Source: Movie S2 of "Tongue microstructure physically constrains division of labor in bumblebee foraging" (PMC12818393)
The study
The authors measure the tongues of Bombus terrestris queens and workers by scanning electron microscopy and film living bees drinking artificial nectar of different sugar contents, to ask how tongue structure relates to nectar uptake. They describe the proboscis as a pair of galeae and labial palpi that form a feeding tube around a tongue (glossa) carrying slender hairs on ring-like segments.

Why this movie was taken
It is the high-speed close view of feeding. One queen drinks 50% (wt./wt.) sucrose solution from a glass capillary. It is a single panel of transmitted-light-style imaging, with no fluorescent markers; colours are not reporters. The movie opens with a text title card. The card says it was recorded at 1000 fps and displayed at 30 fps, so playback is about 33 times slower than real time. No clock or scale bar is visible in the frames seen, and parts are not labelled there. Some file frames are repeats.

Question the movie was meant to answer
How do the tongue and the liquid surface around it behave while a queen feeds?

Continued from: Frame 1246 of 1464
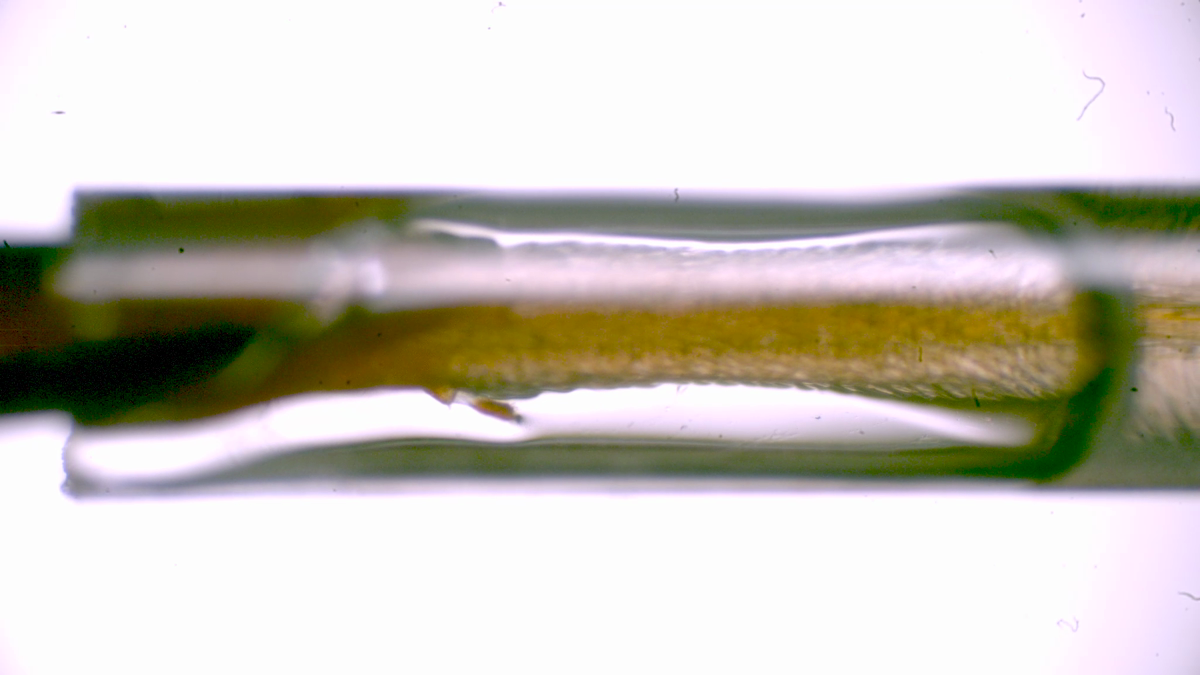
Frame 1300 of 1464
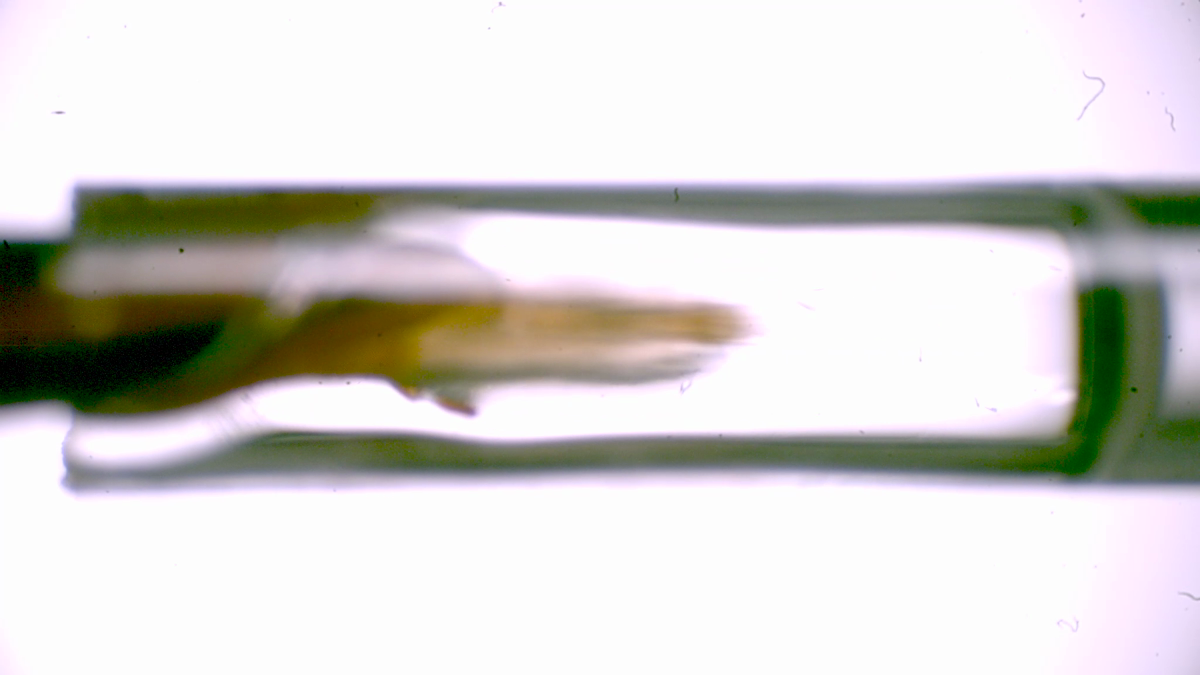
The queen pulls her filled brush out of the syrup and carries it most of the way back, and the hairs close in air rather than at the meniscus. The shaft slides headward without a pause from the loading phase, and the terminal lobe comes into view past the meniscus within about 27 to 30 ms. The tip then accelerates, covering about 0.45 capillary diameter in 9 ms and nearly 0.8 in the next.

Just after release the brush is still over half a diameter wide; 9 ms later the exposed part is about 0.3. Muscle-driven folding, surface tension, or the narrow tube opening pressing hairs back could each narrow it. A pale bulge also builds between the opening and one wall, probably syrup squeezed from the load and waiting to be drawn in.

The climbing wedge along the wall thins away as the brush leaves, perhaps partly joining the load. The meniscus retreats another 0.1 to 0.2 diameter while the shaft moves about three times as far or more, then flattens and slips slightly headward at release, as before.

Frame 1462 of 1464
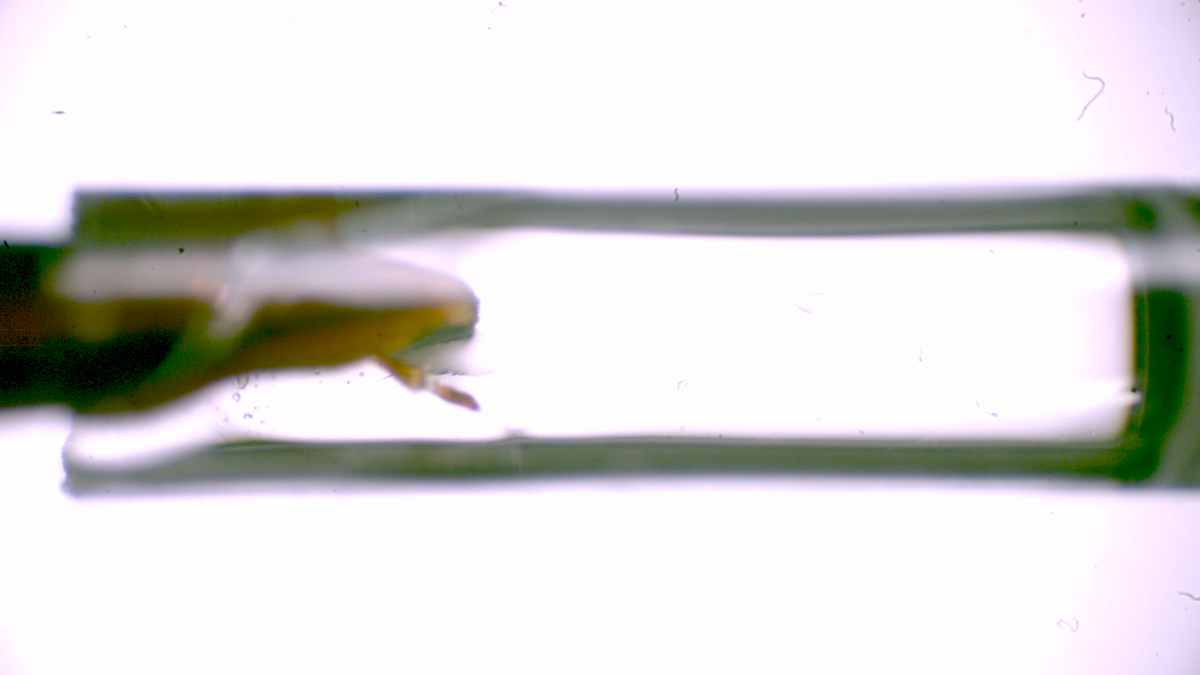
The queen completes one more out-and-back stroke from hidden tongue to hidden tongue in 135 ms at most, and it gives the clearest sign yet that she is draining the capillary. From one retraction's end to the next, including the time hidden, the cycle takes about 150 ms at most. Between matching poses the meniscus shifts about 0.2 capillary diameter deeper. The tube tip moves slightly toward the liquid, so mouthpart withdrawal cannot explain the gap widening from about 2 to 2.2 diameters. Part of that volume may still be film on the wall.

Within 27 ms at most she drives the narrow glossa across this gap into the syrup. Hairs then lift along submerged and exposed shaft, and from about frame 1363 the shaft slides slowly headward as the exposed coat thickens. Syrup again climbs as a wedge between brush and wall. The early retreat of the meniscus outruns the shaft, fitting wicking between the hairs; later the shaft moves about twice as far or more, as retraction would predict.

The brush leaves still spread, about half a diameter wide behind its terminal lobe, so surface tension at the meniscus does not collapse it. Within 27 ms more it is inside the tube, where unloading stays hidden, and the meniscus slips slightly headward.

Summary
The queen lapped eight times in about 1.05 s of real time (frames about 150–1462, with one file frame in five a repeat), or about 7.4 laps per second. Each lap has four steps. A smooth glossa shoots from the galea–palp tube and leaves view within about 10–30 ms. Its hairs rise into a herringbone near full reach. The spread brush is then drawn slowly back for tens of milliseconds, with no real hold, before a faster return in about 25–40 ms. The tongue stays hidden for about 18–30 ms of real time, but about 70 ms once (about 775–862), probably unloading.

Early on, the tube tip lay at or within the liquid (frames 151–433). From about frame 577 an air gap remained between laps, so the tongue had to carry syrup across it. Between frames 433 and 1462 the tube tip ended almost where it began, while the meniscus moved about 2.2 outer capillary diameters deeper. She therefore drained the capillary, minus any wall film. The driving muscles, the unloading and the pump were not visible.

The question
Largely answered. The tongue enters narrow (172, 472, 676), bristles at the end of extension (184, 334, 493), and withdraws with its hairs trailing lengthwise (268, 412) or still spread (979, 1132, 1282, 1438). The meniscus shifts toward the head when the tongue enters liquid, retreats during loading and retraction, then slips slightly back after release. Because it does not shift while the tongue crosses air (625, 1192), displacement explains the outward movement well. Its retreat begins close to when the shaft's texture reverses (about 190, 487, 895, 1054, 1210, 1363), so slow retraction is a main cause. In the last three laps the meniscus at first moves about as far as the shaft or farther, which fits some wicking onto the raised, exposed hairs (1048–1063, 1354–1369). The movie cannot separate wicking from a small suction. One queen at one concentration cannot show how structure limits uptake.

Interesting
1. Meniscus advance per lap fell in each of the last five laps: about 0.49, 0.38, 0.32, 0.27 and 0.22 diameter. Estimated reach stayed near 3.2–3.4 diameters beyond the tube, so the dipped length fell from about 2.7 to 1.2, and each lap took roughly 0.17–0.18 diameter per diameter dipped. Fairly sure of the decline; less sure of the proportion, since maximum reach lies outside the frame. Test: hold the meniscus at fixed distances and weigh intake per lap.

2. Hairs rise along shaft exposed to air as well as submerged shaft (1051, 1207, 1360), while the visible shaft lengthens by about a tenth because its base recedes first. Stretching may erect hairs along the whole tongue, as reported for honeybees (PMC8465255). Moderately sure, as rotating hairs could mimic some stretch. Test: film protraction in air with the ring segments resolved.

3. The brush emerged slender in the first air-gap laps (571, 763) but left the syrup bristly in all four later ones (982, 1132, 1282, 1438). A shorter dip may leave less time for folding before release. Sure of the difference, unsure of cause and effect. Test: compare brush width at exit with volume per lap across gaps and sugar concentrations.

